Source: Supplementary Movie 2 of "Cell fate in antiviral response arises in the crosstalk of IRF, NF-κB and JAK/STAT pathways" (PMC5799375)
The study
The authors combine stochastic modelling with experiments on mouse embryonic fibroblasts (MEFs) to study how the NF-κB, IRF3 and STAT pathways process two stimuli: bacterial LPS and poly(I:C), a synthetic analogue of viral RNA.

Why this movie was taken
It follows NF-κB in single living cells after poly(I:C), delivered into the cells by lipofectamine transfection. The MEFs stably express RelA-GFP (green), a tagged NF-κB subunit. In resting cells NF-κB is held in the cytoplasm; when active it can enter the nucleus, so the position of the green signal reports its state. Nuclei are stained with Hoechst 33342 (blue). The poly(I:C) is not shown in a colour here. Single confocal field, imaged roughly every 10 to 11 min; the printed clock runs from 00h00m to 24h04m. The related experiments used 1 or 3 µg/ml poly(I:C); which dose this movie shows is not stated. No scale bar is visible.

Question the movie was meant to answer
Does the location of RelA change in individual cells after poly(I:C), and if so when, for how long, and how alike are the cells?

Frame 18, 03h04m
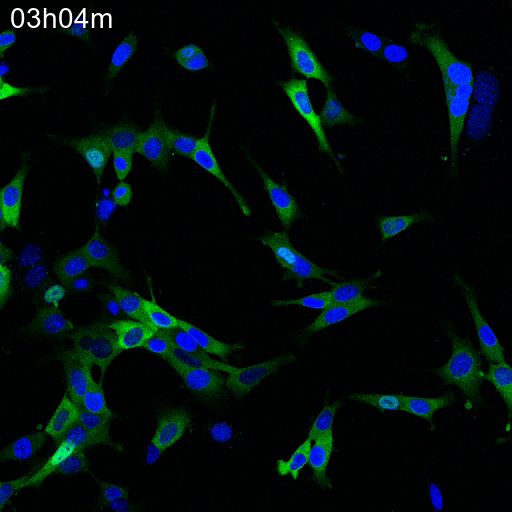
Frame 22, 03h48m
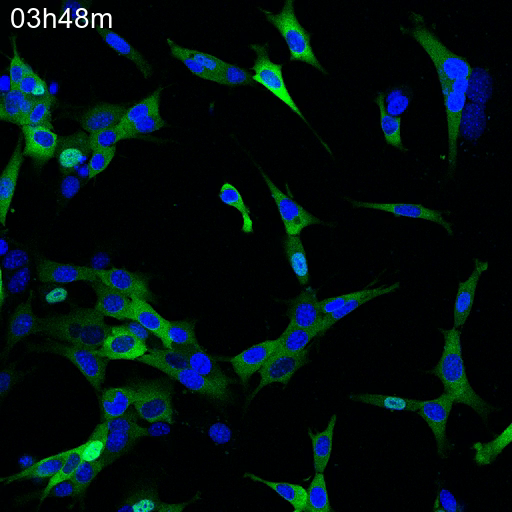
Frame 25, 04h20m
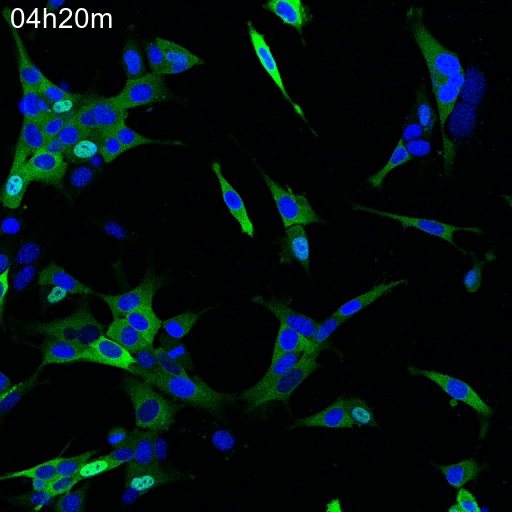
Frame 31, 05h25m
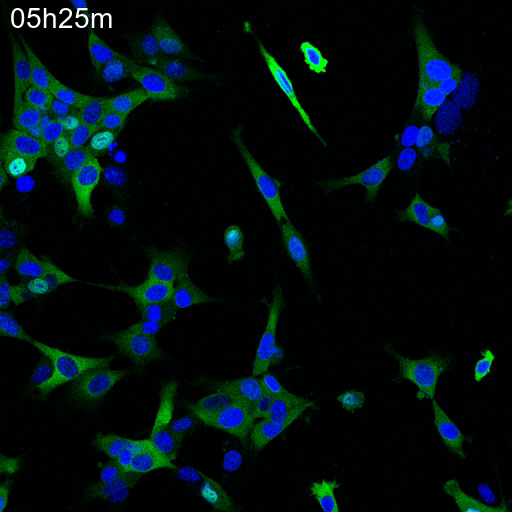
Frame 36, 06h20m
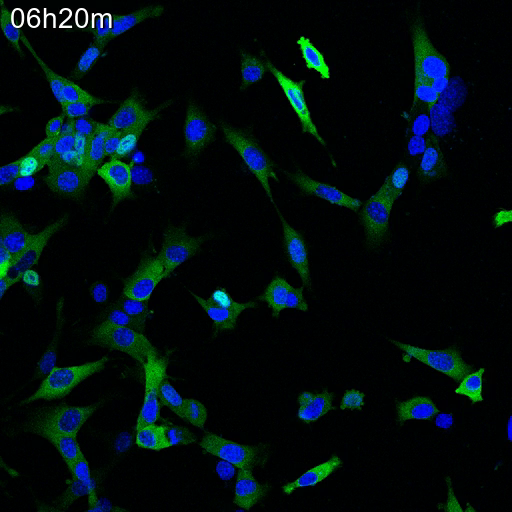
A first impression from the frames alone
Early responders stop crawling and stay anchored for most of a day, even after RelA has left the nucleus. Seen: the left-cluster first responder stays close to one spot from about 02h21m until it shuts off near 23h, while neighbours crawl past. The lower-right early responder rounds at about 05h14m, loses its nuclear RelA, and a small disc-like RelA-bearing cell is still at that spot near the end, apparently the same cell. A ragged compact cell beside it is also nearly fixed from about 11h45m to 18h27m; its NF-κB history is unknown. The responders that switched on at 11h and 16h spread or crawled and shut off in 3 to 4 h. Inference: the early, possibly heavily dosed, cells enter a lasting compact, non-motile state that outlives the NF-κB signal. PKR/RNase L translation arrest is one candidate; lipid toxicity is another. The notes discuss shrinkage but not this long immobility.

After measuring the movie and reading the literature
Early responders end up still; cause unproven
Of five early-responding mouse cells checked by eye in this movie, the three that could be followed to the end finished nearly motionless, one of them for 18 hours, but stillness usually came long after NF-κB switched on, the whole dish slowed, and cells that move are harder to follow, so it is unproven that responding makes cells stop.

First, what is missing: no dose label, no mock-transfected movie, no viability or translation marker. The track-level tests that could be run found no slowing of responders (speed ratios 0.79-0.91, P = 0.27-0.57), although they are weak and contain false calls.

The strongest case stands. A crawling early responder rounds at frames 30-31 and remains within about 6 px for 18 hours. RelA leaves its nucleus by frame 56, so it outlived its signal. Later its nucleus fades and its outline becomes smooth and still, while about 70% of the green signal remains. A textbook apoptotic cell in the same movie fragments its nucleus and loses its green within about 1.5 hours; this one does neither. I infer an injured, slowly failing cell; a living arrested cell is possible. It is one cell of five checked.

The second named responder was misdated. It moved as before for eight hours with nuclear RelA, and became stationary only from 10h51m (2-hour displacement 17-19 px, then 4.8), with a shrunken nucleus. A third responder, which I added, also stayed near one place and was nearly still from about 16 h, though it moved more as its RelA faded. Two others kept moving, one faster than most of the field, and were then lost.

The ragged compact cell is a clump whose bright member has cytoplasmic RelA, and it disperses.

So all three Movie 2 responders followed to the end finished nearly still. In Movie 1 the only one followed to the end also finished compact, after moving about four nuclear diameters with nuclear RelA. This favours the idea more than I first allowed. By confinement the three rank 1, 4 and 7 of 30 long tracks (chance P = 0.0057). But two were nominated for being still, moving cells are lost from view, and the one chosen otherwise ranks 7 of 30 (P = 0.23). The whole field slows 2.4-fold, and some cells with no seen response are as confined.

I therefore reject that RelA entry usually stops cells, and leave open whether responding leads to late immobility. The figures and passages examined report RelA timing, uptake and death, not movement. RNase L is known to restrain fibroblast migration, but no mechanism is tested here. Needed: matched tracking from before entry, with dose label and lipofectamine-only controls.

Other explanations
(1) Responding leads, hours later, to lasting immobility (about 20%). FOR: 3 of 3 Movie 2 responders followed to the end and 1 of 1 in Movie 1; disc, 33 and 74 rank 1, 4 and 7 of 30 long tracks by confinement, P = 0.0057 if picked at random. AGAINST: disc and 33 were nominated because they were still; the one not nominated, 74, ranks 7 of 30 (P = 0.23); mobile responders 193 and 245 were lost; track-level tests show no effect: nuclear RelA vs off 11 vs 229 tracks, speed ratio 0.91, P = 0.57; at 8-24 h 0.81, P = 0.28; early responders vs others 7 vs 212, 0.79, P = 0.27. Those tests are weak and include false calls (314, 439, 304, 840) and omit most of the disc. (2) RelA entry itself stops cells (about 5%): tracks 33, 193, 245 and 3 Movie 1 cells move on; disc and, briefly, 74 favour it. (3) General slowing (about 85% contributes): 2.4-fold without 33; cannot explain disc at 5h. (4) Bystanders equally still: dim tracks 749 and 716 (median radius 4.5, 5.5 px) and bright cytoplasmic cells 397, 546 (2-h displacement 7.7, 7.8 px); earlier history of dim tracks unknown, and none matches the disc. Track 840, which I first counted here, is apoptotic debris and is withdrawn. (5) Different cells at the disc spot: about 5%. (6) Lipofectamine or light toxicity: no mock movie, untestable.

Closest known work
Nearest opened: PMC4792562, RNase L is a negative regulator of cell migration (passages). Same: mouse fibroblasts, dsRNA-linked pathway, less movement (Rnasel-/- MEFs migrate more; overexpression cuts NIH3T3 migration by about two thirds; 2-5A suppresses migration of prostate cancer cells). Different: transwell populations, no poly(I:C), no NF-kB history of single cells, no rounding. Left as new: the history of one rounded responder that clears nuclear RelA and persists 18 h without fragmenting. PMC5799375 (passages and figures opened): same movie, RelA and apoptosis only. Not opened, seen as search openings only: PMC5372545 (RNase L and prostate cancer migration), PMC4174632 (poly(I:C) transfection, apoptosis and growth arrest), PMC5404316 (poly(I:C) promotes keratinocyte migration, opposite direction). Five searches returned no single-cell motility study after transfected poly(I:C).

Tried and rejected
Stage drift or frozen frames: none. Swapped cells at the disc spot: unlikely. Ragged cell as third example: rejected. My earlier use of track 840 as a still bystander: wrong, withdrawn. Responder calls 314 (bright cytoplasm over nucleus), 304 and 439 (identity jumps) and 397: false. Automatic tracking lost the disc and the best Movie 1 responders; these were read by eye. Automatic outlines of the compact Movie 1 cell merged with neighbours in several frames, so its drift is not quantified precisely. My earlier statement that this cell re-spreads was too strong: it elongates but stays compact.

